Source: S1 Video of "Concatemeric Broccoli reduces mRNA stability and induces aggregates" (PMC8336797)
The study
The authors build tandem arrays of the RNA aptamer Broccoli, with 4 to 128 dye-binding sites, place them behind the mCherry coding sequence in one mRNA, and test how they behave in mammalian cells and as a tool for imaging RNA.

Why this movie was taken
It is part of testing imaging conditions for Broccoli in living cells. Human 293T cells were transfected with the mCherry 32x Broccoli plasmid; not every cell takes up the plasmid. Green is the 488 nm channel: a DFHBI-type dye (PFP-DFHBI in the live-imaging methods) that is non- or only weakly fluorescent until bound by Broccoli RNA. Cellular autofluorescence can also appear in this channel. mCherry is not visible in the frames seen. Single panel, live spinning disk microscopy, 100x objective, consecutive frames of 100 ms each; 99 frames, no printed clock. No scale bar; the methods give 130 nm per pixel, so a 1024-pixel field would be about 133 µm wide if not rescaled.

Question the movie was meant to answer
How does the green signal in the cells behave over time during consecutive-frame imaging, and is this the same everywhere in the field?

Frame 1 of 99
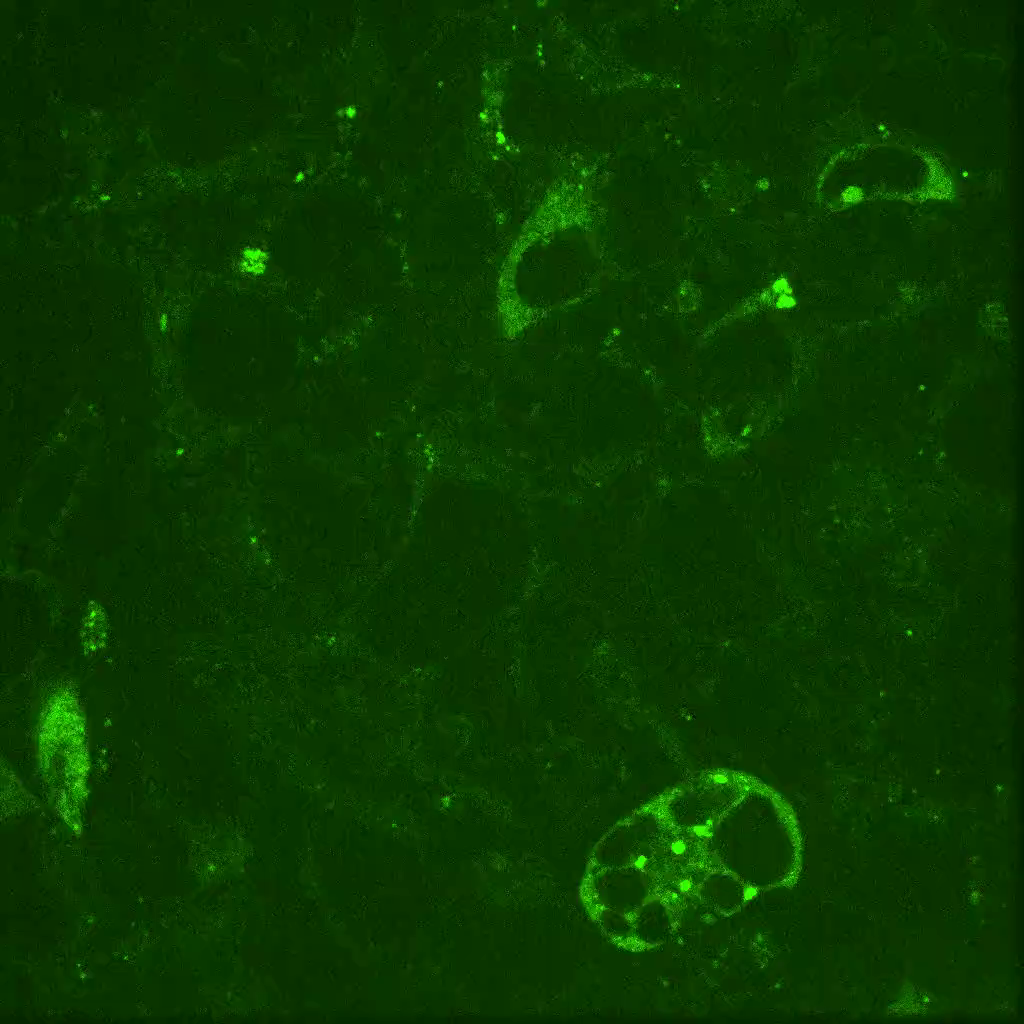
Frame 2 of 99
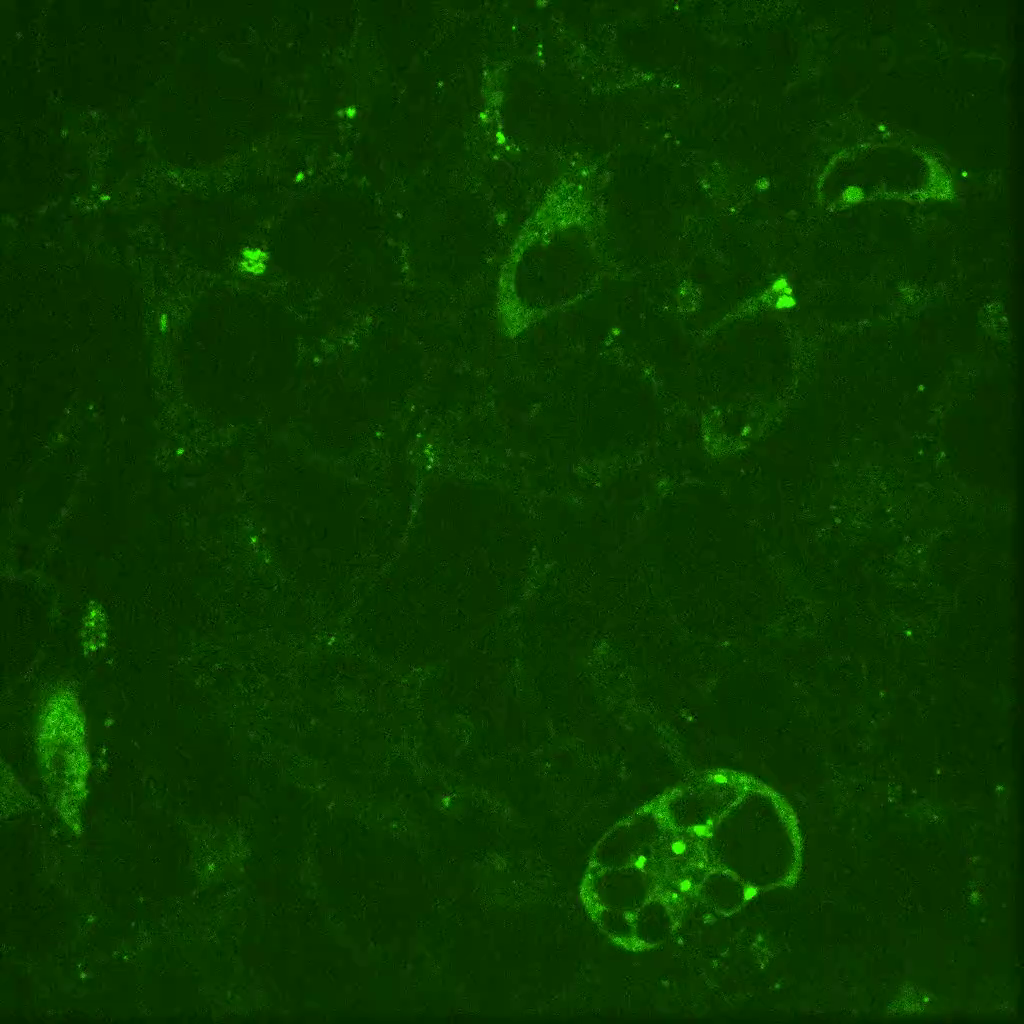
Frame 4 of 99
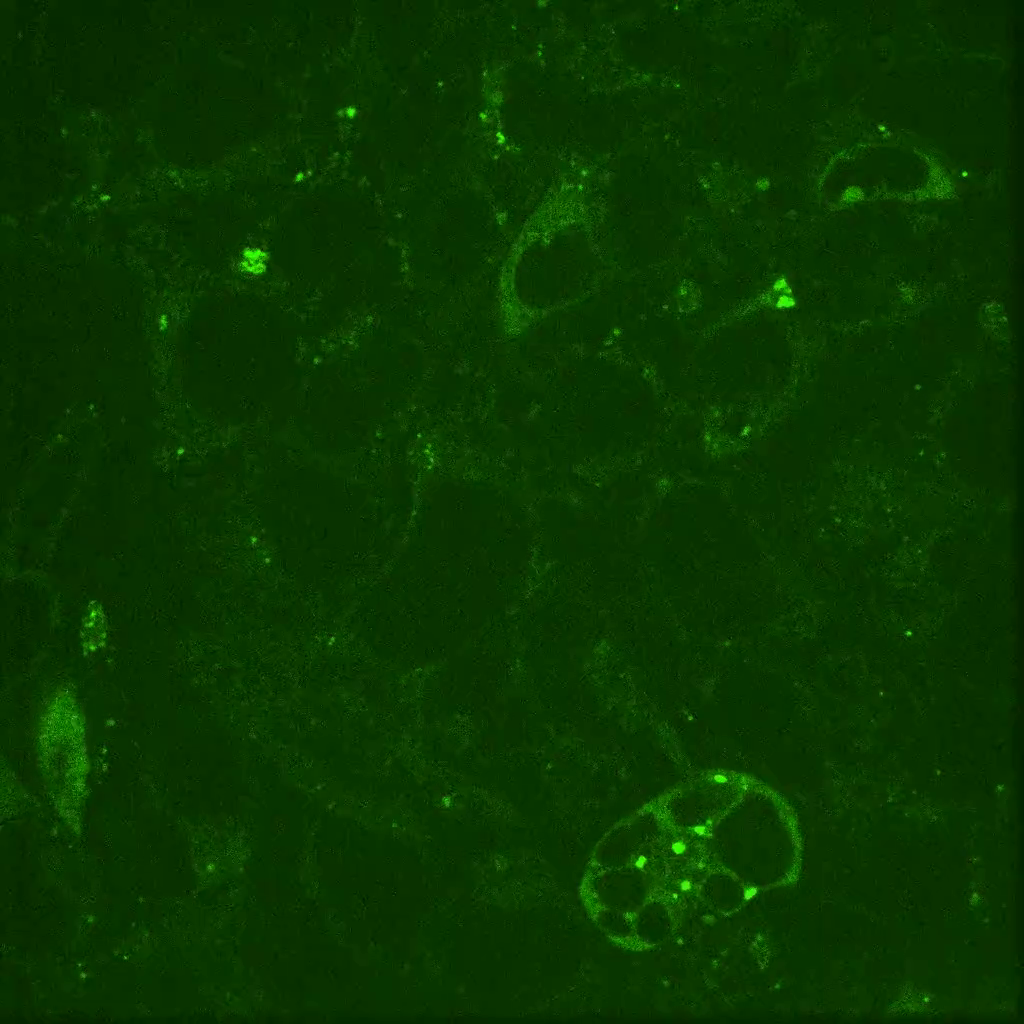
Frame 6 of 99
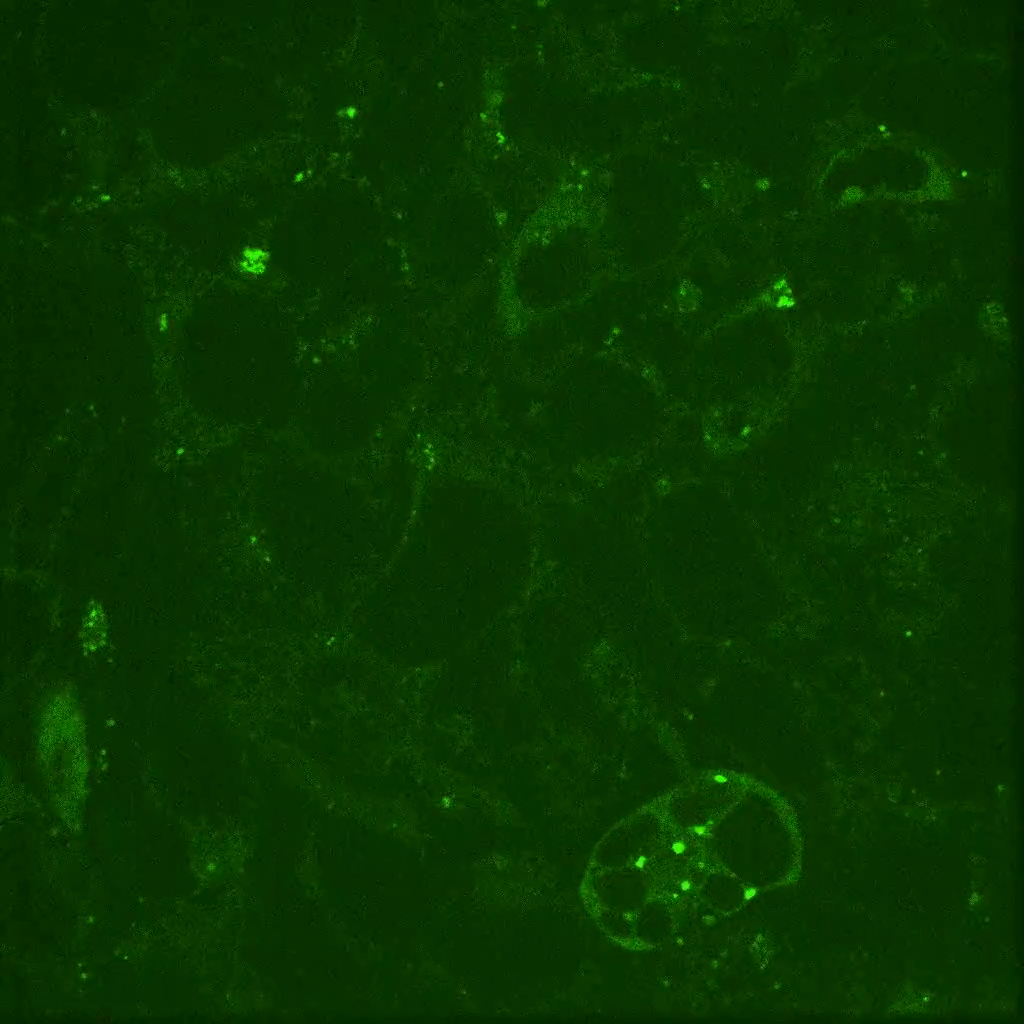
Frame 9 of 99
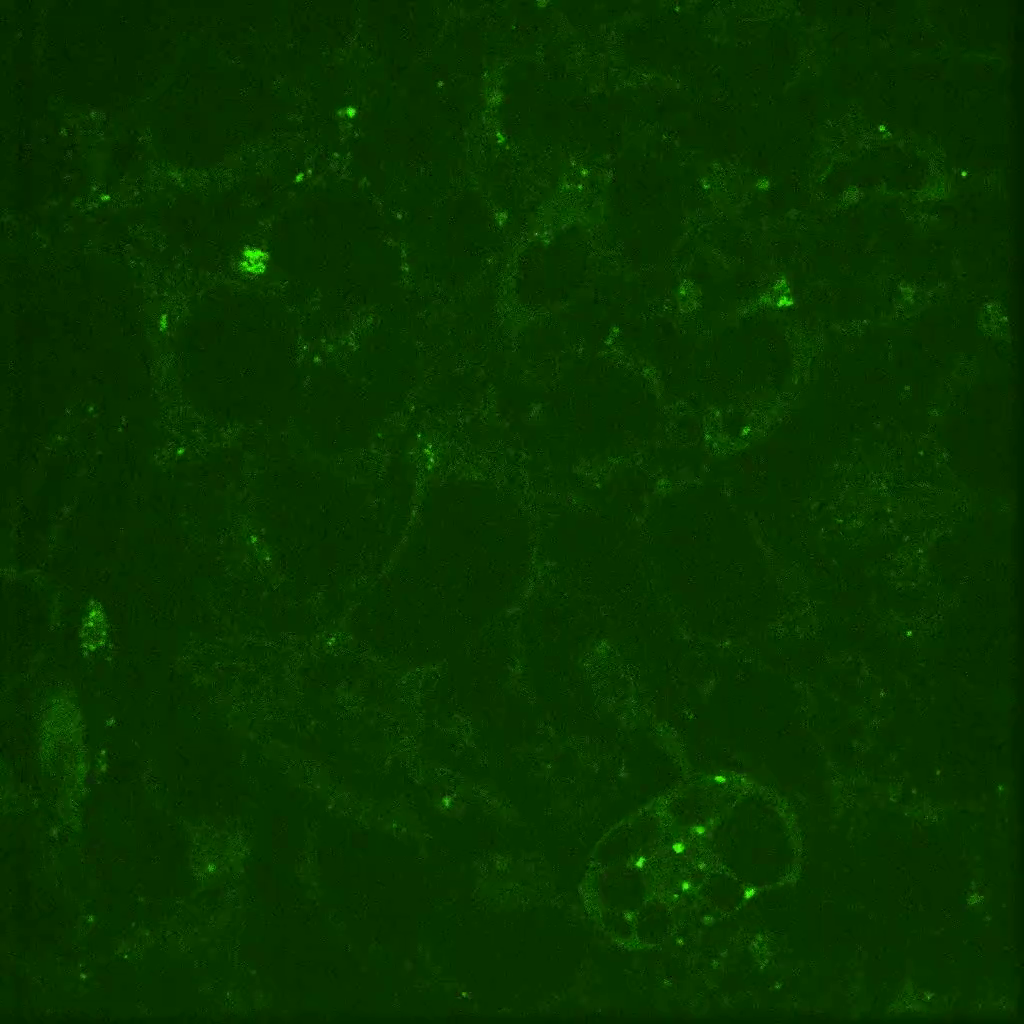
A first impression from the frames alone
Bright cells of very different brightness lose diffuse signal with the same fast time course. The frames show these cells fading together: about half is left at 0.4 s, about a quarter at 0.8 s and about an eighth at 1.4 s, whatever the starting level. This is close to one first-order process. A shared rate suggests light acts on each aptamer-dye complex independently, with little influence from RNA load. If dye supply were limiting, the brightest cells might be expected to decay differently. That interpretation is inference, because mCherry is not shown.

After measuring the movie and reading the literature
Glowing RNA cells fade together, almost equally fast
Under continuous blue light the diffuse RNA-dye glow of four bright cells in one movie halves in about 0.3 to 0.4 seconds at nearly, but not exactly, the same rate, which fits the known rapid light-driven switching-off of this type of dye.

The tests that would settle the cause (laser-power series, mCherry, flat field, dye-only and EGFP controls) cannot be run on these compressed 8-bit, single-channel movies. What follows is one field with four well-resolved cells, plus one punctate cell in another field.

Cells carrying the mCherry-32x Broccoli plasmid glow because a DFHBI-type dye becomes fluorescent when the RNA holds it. Under back-to-back 100 ms exposures the diffuse glow of 4 of 4 bright cells falls with half-times of 0.32-0.40 s, leaving about a half, a quarter and 10-20% at 0.4, 0.8 and 1.4 s. The reader's numbers hold. The cells' mean brightness differs only 1.9-fold; the broad range comes from inside cells (about 6-fold) and from five dimmer regions. Eight of nine regions have rates of 1.72-2.20 per second; one has 1.41. Over 103 tiles, rate and amplitude are uncorrelated. Other structures in the field fade far more slowly.

The rates are close, not identical. Four cells span 28%, more than fit error, and the order survives fit window, gamma and brightness matching. Rate rises slightly with brightness in two of four cells, and falls down the field without a detectable trend inside any cell. Uneven light and cell differences cannot be separated.

S2 shows the same cells with exposures 5 s apart. After 15 exposures they keep 56-75%, where the S1 rate without recovery would leave about 5%. A fade-and-recover model gives 21-31% recovery per interval; its predicted residue under continuous light (2-4%) matches the observed 2-9% only roughly. Two of the four cells drift lower later, and S2 contains a brightness jump at frame 6. In S3, a punctate cell fades at 2.4 per second, with 2 of its 29 spots persisting.

Light-driven loss from individual complexes predicts a common rate. But recovery is too slow to matter in the first second, so equal decay says little about dye supply, and independence of complexes is compatible, not shown.

The paper states the rapid bleaching and recovery and used rapid bleaching to find Broccoli cells, without rates in the text read. A review of earlier Spinach work describes the same loss within 2 s, recovery, and rescue by pulses every 5 s; exponential fits of live-cell Broccoli bleaching also exist. What is left is a small quantitative footnote to known behaviour, useful mainly for choosing exposure intervals.

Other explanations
(1) Autofluorescence bleaching, about 5%: against, other structures fade much more slowly and S2 implies recovery; an untransfected dye-only dish is missing. (2) Irreversible dye bleaching with replacement by fresh dye, versus reversible isomerisation: not separable here, and both are included in the main explanation. (3) Dye supply limits the decay, about 5%: against, rates do not fall in brighter pixels; but recovery is too slow to matter early, so this is a weak test. The crescent's lower recovery (21% against 30-31%) is one cell that also drifts. (4) Display, codec, focus or lamp change, about 3%: against, stable contrast persists and ordering survives gamma 0.7-1.5; mild display non-linearity could still create the weak brightness trend. (5) For the residual 28% only: illumination gradient or cell environment. Position across cells favours the first, no significant within-cell trend leaves it unproven.

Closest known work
Nearest opened: PMC4923196 (review, passages read), describing Han et al. 2013 on Spinach-DFHBI: below 5% within 2 s of continuous light, about 90% recovered with pulses, 0.2 Hz pulses prevent loss; photoisomerisation, unbinding and rebinding proposed. Same behaviour and pulse interval; differs in aptamer and system (slide, E. coli). Han et al. itself was not opened. PMC8336797 (source, opened): same movie, rapid bleaching and recovery stated without kinetics. PMC5811451 (passages): live-cell dBroccoli bleaching curves fitted to exponentials, Mango over 10 times more stable; no brightness dependence in the passages read. PMC8016939 (passages): bound DFHBI can photoisomerise and escape, reversibly. PMC13293987 (passages): protocol advising limited light. PMC13714808 (passages): review of exchangeable probes, nothing closer. Broccoli and Corn photostability papers were unavailable or tried under a wrong id. Left as new: only the near-independence of rate from local brightness for a 32-copy array in four cells.

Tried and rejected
Fits with a 40 px ring had a nearly empty background for the spindle and gave false negative plateaus; redone with 70 px. The strong brightness dependence of the vacuolated cell in a check (1.22 to 1.74/s) shrank to 1.60-1.86 but did not vanish. Stretched fits (beta about 0.9) rest on the a check masks and were not repeated. Bright puncta lag (vacuolated-cell punctum 0.88, 0.67, 0.30 at 0.4, 0.8, 1.4 s); clipping probably explains it, which was not tested. Illumination gradient as the full cause: no significant within-cell trend. S4 kinetics dropped for duplicate frames. One S2 script ran out of memory.

